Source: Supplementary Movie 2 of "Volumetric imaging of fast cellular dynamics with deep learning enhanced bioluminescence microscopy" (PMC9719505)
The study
The authors build a low-light microscope and combine it with neural networks that denoise images, so that samples tagged with light-emitting luciferases can be filmed with short exposures and no excitation light. They test it on cultured cells, worms, zebrafish embryos and stem cells.

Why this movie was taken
It is the stem cell test. Living mouse embryonic stem cells (G4 line), grown as three-dimensional colonies (spheroids), stably express a luciferase (mTurquoise Nanolantern) fused to histone, which marks nuclei. Grey level is bioluminescence, produced where the luciferase meets its cofactor, fluorofurimazine, which was perfused continuously through the dish at 37 °C. Single panel; the video was denoised with a neural network for display. Z-stacks (5 µm spacing, 500 ms per slice) were taken every 5 min; whether a single plane or a projection is shown is not stated. The printed clock runs from 00:00 to 00:25, labelled min; with six frames this fits 0 to 25 min. Scale bar 100 µm.

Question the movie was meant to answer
Where in the spheroids is the nuclear signal seen, and how do its position and brightness behave over time?

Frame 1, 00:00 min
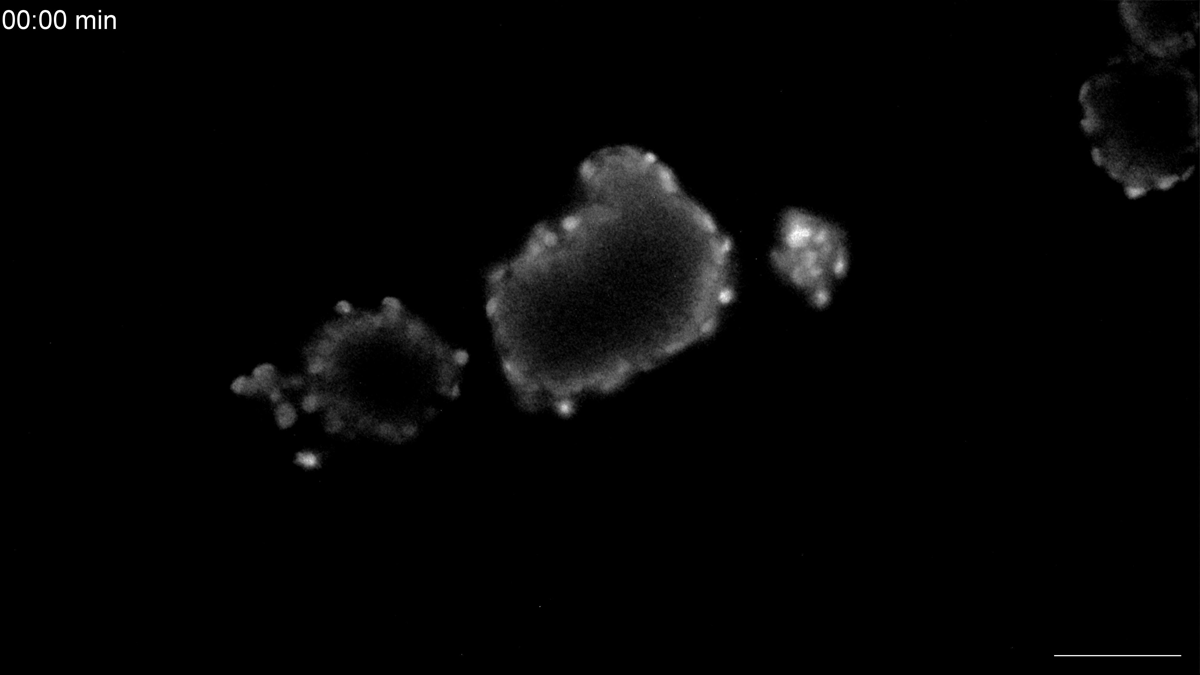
Mouse embryonic stem cells adhere to one another and grow here as compact spheroids, each cell carrying a histone-luciferase fusion in its chromatin. Nanolantern-type reporters pair a luciferase with a fluorescent protein that takes up part of the reaction energy. Light requires oxygen and fluorofurimazine but not ATP, so a glowing nucleus reports three things: the cell holds the fusion, the cofactor has reached it, and its photons can escape. The movie tests where these conditions are met and whether they hold during continuous perfusion.

At the start, the outer cells are already making light. Nuclei stand out as discrete spots around the large central colony, roughly 200 µm across, while its interior is nearly dark; the smaller spheroids beside it show the same rim. A cluster only about 60 µm wide glows throughout, as expected if every cell lies close to the medium. Probably the outer cells take up and consume cofactor before it diffuses inward, perhaps with oxygen also falling toward the core. Light scattering, reporter silencing, dead inner cells or a cavity could also darken the centre, and one frame cannot separate these. Nuclei differ in brightness even along one rim, perhaps through unequal expression, chromatin content or focus.

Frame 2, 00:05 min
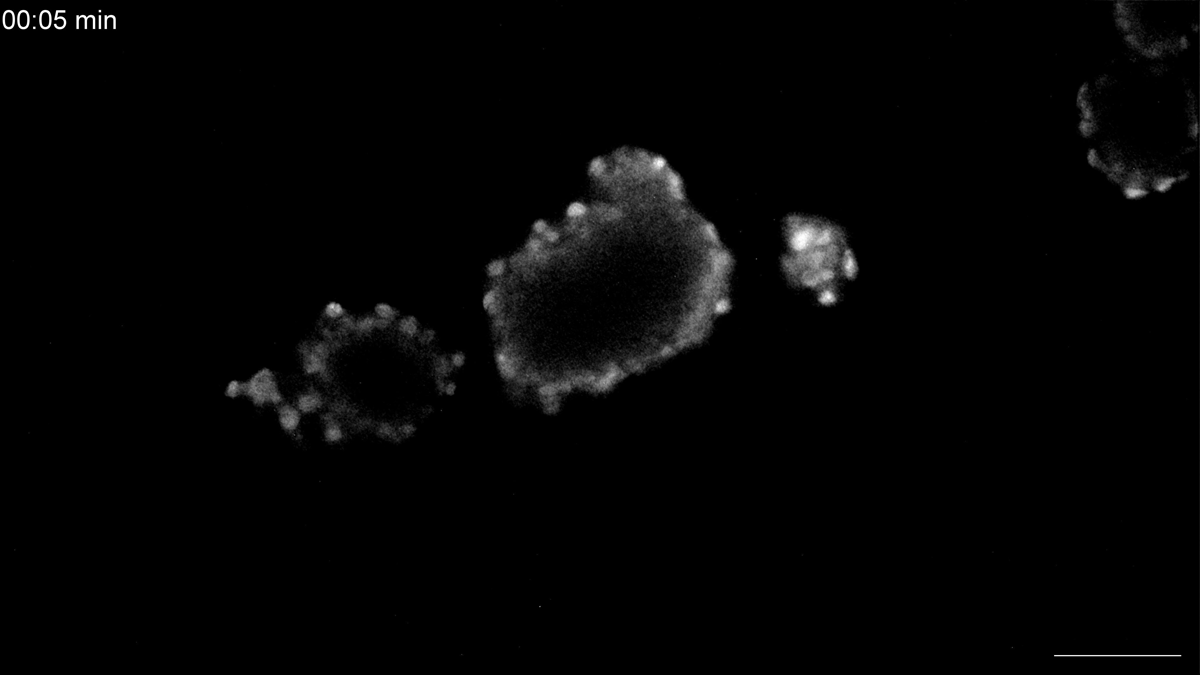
The large colony turns as one body: nuclei on its lobe move one way, those on the opposite edge move the other, and those on the two flanks shift to match, a clockwise rotation of about 5°. Neighbouring nuclei keep their order, so the cells, including those of the lobe, are probably held together by adhesion (in mouse stem cells, largely E-cadherin; PMC1762325). The small cluster and the left spheroid shift by several micrometres in different directions, and both turn a few degrees the other way. This argues against simple stage drift; medium flow or loose attachment is a likelier cause than cell crawling.

The light stays in the outer cells, and the core of the large colony becomes darker rather than filling in. Cofactor is therefore not visibly advancing inward over these five minutes. The darker core need not mean that inner cells dim: rim nuclei also look more distinct, so less out-of-focus haze could explain it, and fixed camera specks outside the colonies brighten, so the display was probably rescaled between the two frames. The bright isolated cell beside the left spheroid is no longer seen; it may have been carried off, left focus or lost its signal.

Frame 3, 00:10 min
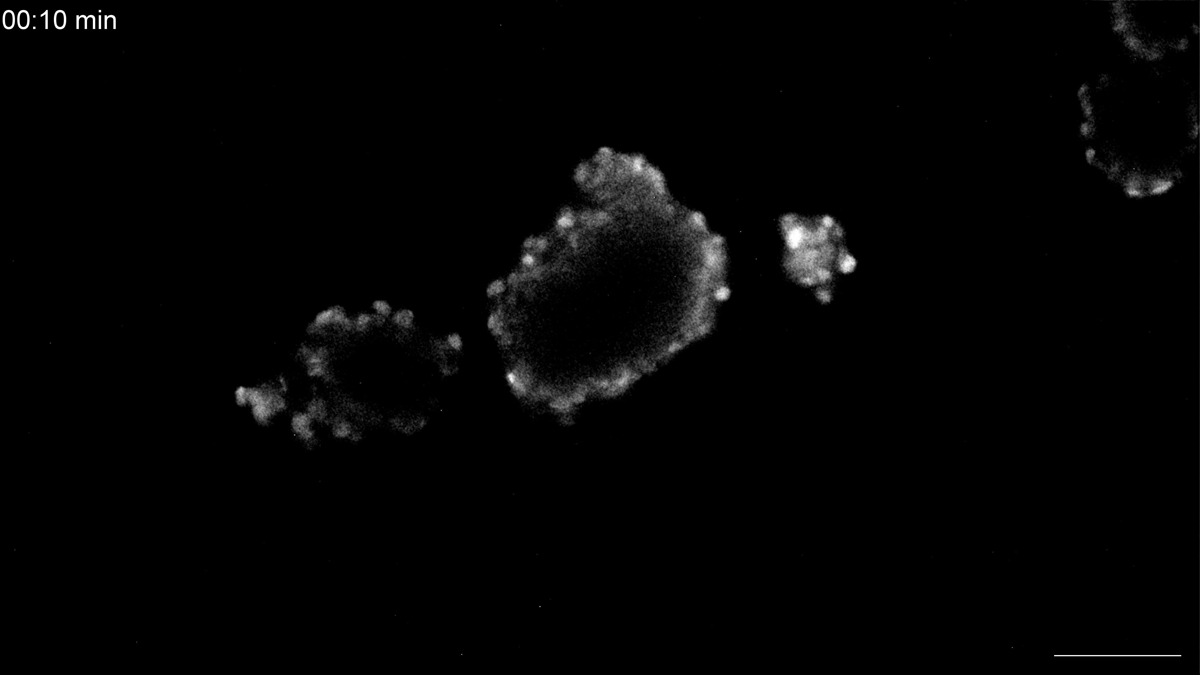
The large colony is still turning as one body, but now counterclockwise, opposite to the earlier turn. Its lobe and opposite edge move in opposite directions by roughly 10 to 15 µm, while nuclei on the two flanks shift to match, a turn of about 8°. The neighbouring left spheroid also turns about 8° counterclockwise with its attached tail of cells, but for it this continues the slight turn it had already begun. The small cluster barely moves. Only the large colony has clearly reversed, and a reversal within minutes with every nucleus keeping its place favours passive rocking, probably by perfusion flow on a loosely attached spheroid, over directed cell migration. The left spheroid's one-way turn does not itself distinguish flow from collective cell movement.

Individual nuclei along the rims brighten or fade while others hold steady. Because the colonies are moving, tilt through focus is a simple explanation, though uneven cofactor delivery could also change a nucleus's output; a rapid change in histone-luciferase content is less likely.

Light remains peripheral after ten minutes, and the large core stays dark while the small cluster still glows throughout. This weakens the idea of a quickly advancing cofactor front, but does not separate a steady supply limit from light scattering or a non-luminous core.

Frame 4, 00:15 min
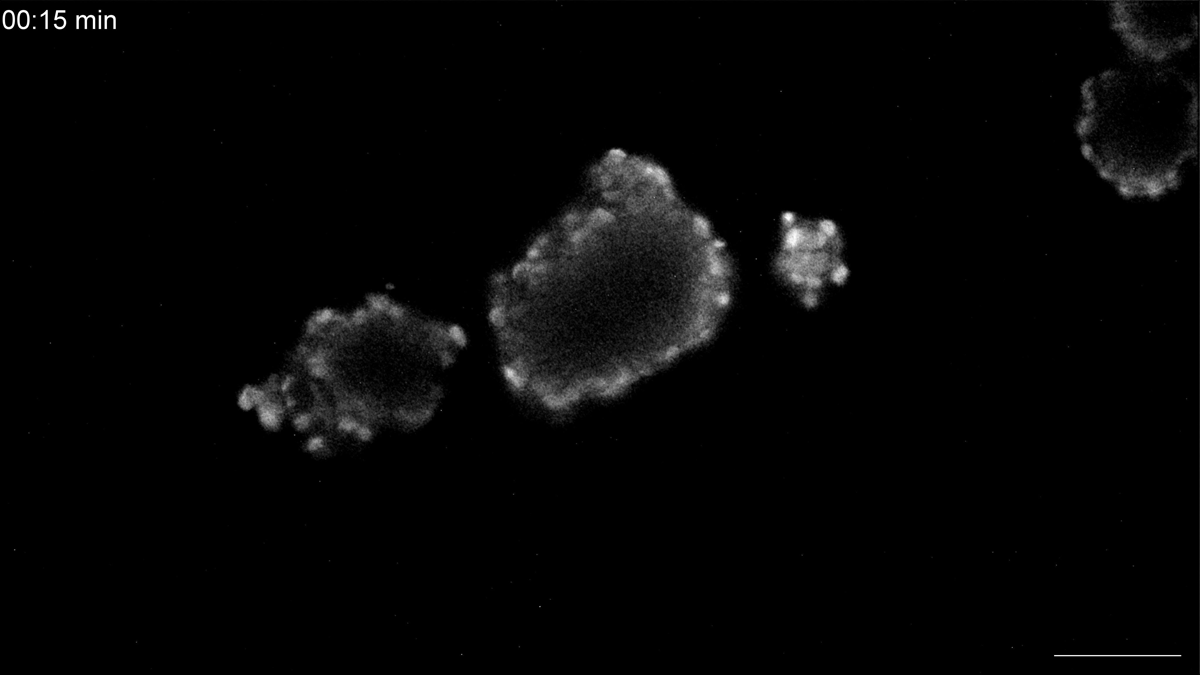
The large colony rocks back clockwise by about 3 to 4°: its lobe moves one way while the opposite edge shifts slightly the other way. The small cluster turns clockwise by about 11° and the far spheroid by about 5°, but the left spheroid keeps turning counterclockwise, by about 4°. The colonies do not follow one shared motion; loose, separate attachments disturbed by local flow would fit.

The interiors of the large colony, the left spheroid and the far spheroid all become brighter together, yet the glow is diffuse and no nuclei resolve within it. A change shared by separate colonies points to a common cause. A pulse of cofactor in the perfused medium is one: the authors attribute transient intensity changes in this movie to small variations in cofactor availability and distribution. A shift in focus, adding light from cells above or below, is another; new nuclei appearing between the left spheroid and its tail, with others lost from the rims, fit it. Display scaling must contribute too, because fixed camera specks outside the colonies brighten about twofold, as much as the left and far spheroids do. Even if more cofactor did arrive, brighter outer cells could spread scattered light over the core, so the glow does not show that inner cells switched on. Resolved nuclei remain peripheral, and deeper cofactor penetration is not established.

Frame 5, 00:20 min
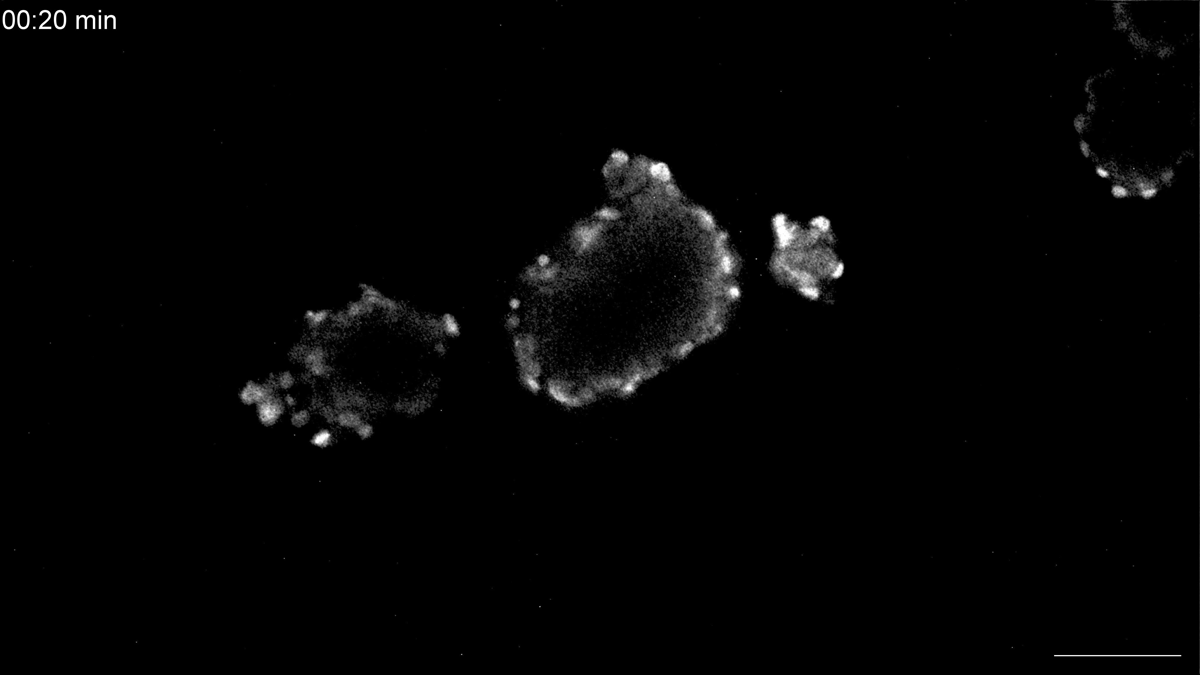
The rise in core light was temporary: the interiors of the large colony and the far spheroid are dark again, while many rim nuclei sharpen into discrete spots. Lasting cofactor entry into the core should have kept it bright. A short pulse of cofactor and a passing shift in focus would both give this rise and fall, so the return does not choose between them. The fall is probably more than a display change, because fixed camera specks hold nearly steady while the light displayed from the large, left and far colonies drops by roughly 30 to 50%. The small cluster and the lobe keep bright nuclei, so any loss is uneven, perhaps because cofactor reaches the colonies unequally or because some cells tilt out of the imaged plane. The image also becomes grainier, as expected if fewer photons are being amplified more. Bright nuclei therefore do not exclude a general fall in cofactor supply.

The small cluster still glows throughout, but its brightest nuclei now lie at its edge, so exposure to the medium may matter even there, or its inner nuclei are simply blurred.

The large colony turns back counterclockwise by only about 3° and shifts roughly 8 µm toward the small cluster, which moves about 4 µm toward it and also turns counterclockwise. This back-and-forth motion still favours passive rocking, and the narrower gap is not evidence of attraction or fusion.

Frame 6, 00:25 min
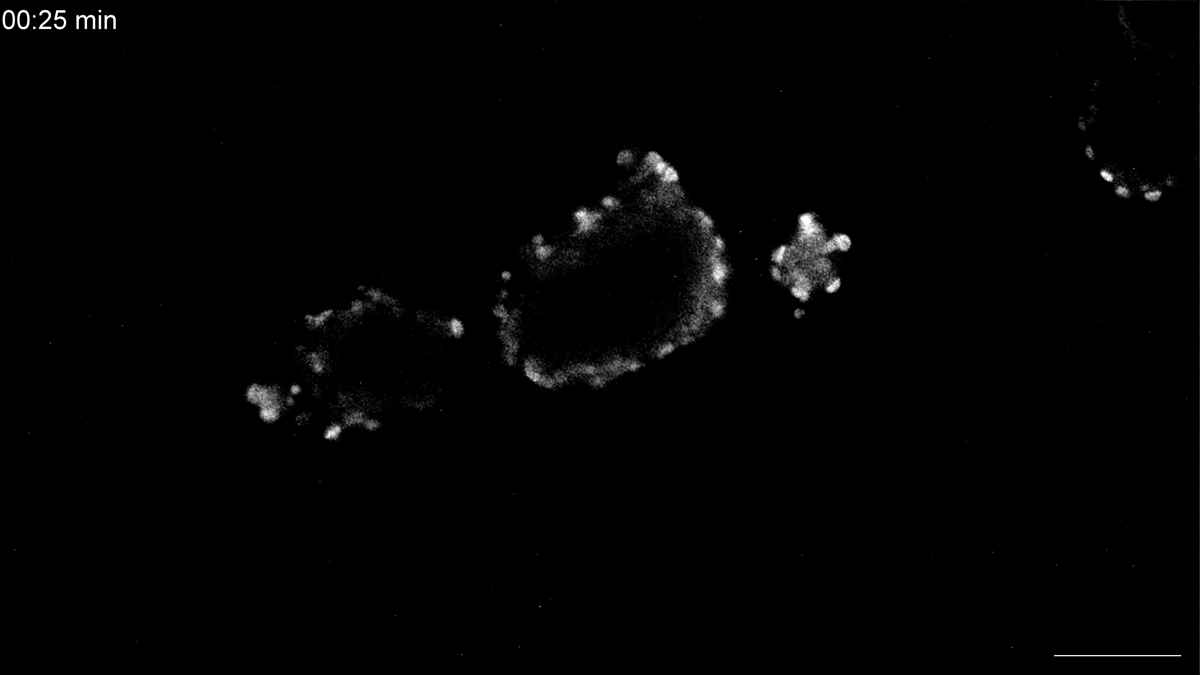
The large colony rocks back clockwise by about 9°: its lobe and opposite edge move in opposite directions, and nuclei on the flanks shift to match while keeping their order. The small cluster, which had just turned slightly counterclockwise, now turns clockwise by about 30°, while the left spheroid mainly shifts a few micrometres. Unequal motion still fits loosely held bodies pushed by local flow.

The large, left and far colonies dim together, each losing close to half of its displayed light, whereas the small cluster loses about a fifth. Diffuse light inside the colonies fades most, and many rim nuclei, including those on the lobe, still stand out. Camera specks fade much less than the larger colonies do, so display scaling alone is unlikely to explain the loss. A fall in cofactor supply, consistent with the authors' account of fluctuating availability, would dim separate colonies at once and could spare a small, exposed cluster; a shift of focus could also act on all of them. The movie does not separate these. Even the small cluster now has bright edge nuclei around a fainter, unresolved interior, so its earlier whole-body glow did not show equal emission from every cell.

Over 25 minutes, resolved nuclear light stays peripheral with no lasting inward advance. This fits limited cofactor supply, but light scattering or non-luminous cores remain possible. Oxygen is a weaker candidate for a colony about 100 µm in radius: tumour spheroids stay oxygenated to the centre up to a radius of about 230 µm (PMC3899881), though stem cells may consume it at a different rate.

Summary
Mouse embryonic stem cells, held together as spheroids probably by E-cadherin, carry a histone-bound luciferase that glows only where fluorofurimazine and oxygen reach it and the light can escape. At 00:00, outer nuclei already shine around the dark core of the large colony and around its neighbours, while a cluster about 60 µm wide glows throughout. Between 00:00 and 00:25 the large colony reverses its rotation at every step, by about 3 to 9°, its nuclei keeping their order. The left spheroid instead turns steadily counterclockwise, nearly 20° in all, and the small cluster makes one turn of about 30° at the end. Loose attachment disturbed by medium flow is more likely than cell migration, which is not excluded. Core light rises diffusely at 00:15 but resolves no nuclei and falls again at 00:20. The authors attribute such transient changes to varying cofactor availability and distribution; out-of-focus light and display scaling may also contribute. By 00:25 the interiors are darkest and the large, left and far colonies have dimmed together, yet many nuclei on the lobe, the tail and the small cluster's edge remain bright. Outer cells thus stay luminous without any visible lasting advance of the signal inward.

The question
The movie answers this partly. Resolved nuclear signal lies in the outer cells of the larger spheroids in every frame, most plainly at 00:05, 00:20 and 00:25. Its position holds relative to each colony while the colonies turn. The small cluster glows throughout at 00:00 but mainly at its edge by 00:25. Brightness is uneven: diffuse light rises at 00:15 and then falls, and between 00:20 and 00:25 the three larger colonies each lose about half of their displayed light, the small cluster about a fifth. Display scaling is not constant: fixed camera specks brighten roughly two- to fourfold from first frame to last, and the image grows grainier. The colonies' true light has therefore probably fallen more than it appears, but by an unknown amount. The movie does not show whether falling cofactor or shifting focus causes this, nor why cores are dark. Limited cofactor, scattering and non-luminous cores all remain possible; oxygen limitation is less likely at this size, judging from tumour spheroids (PMC3899881).

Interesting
First, the small cluster changes from a rounded body at 00:00 to one with bright nuclei projecting from its edge at 00:25. Its outer cells may be rounding up or loosening their adhesion. Confidence is low, because rotation could expose a different section, and fading haze would also make the outline look more jagged. A membrane marker, E-cadherin imaging and full z-stacks would test this.

Second, the left spheroid's tail stays bright at 00:25 while most of its body fades, and the small cluster loses less light than the larger colonies. Cells with more exposed surface may receive more cofactor or oxygen. Confidence is moderate for the contrast, low for the cause. Varying flow and cofactor dose, with an oxygen sensor and a fluorescent measure of the same reporter, would separate supply from expression.

Third, some rim nuclei outshine close neighbours. They may differ in histone-luciferase content or in cell-cycle stage, or be damaged cells that admit cofactor more easily. Uneven drug pumping is a weaker explanation, since fluorofurimazine was not exported by human ABCB1 or ABCG2 in cultured cells (PMC10659404). Confidence is high that brightness is uneven, low about why. Reporter fluorescence, a DNA stain and a viability dye in the same cells would distinguish these.

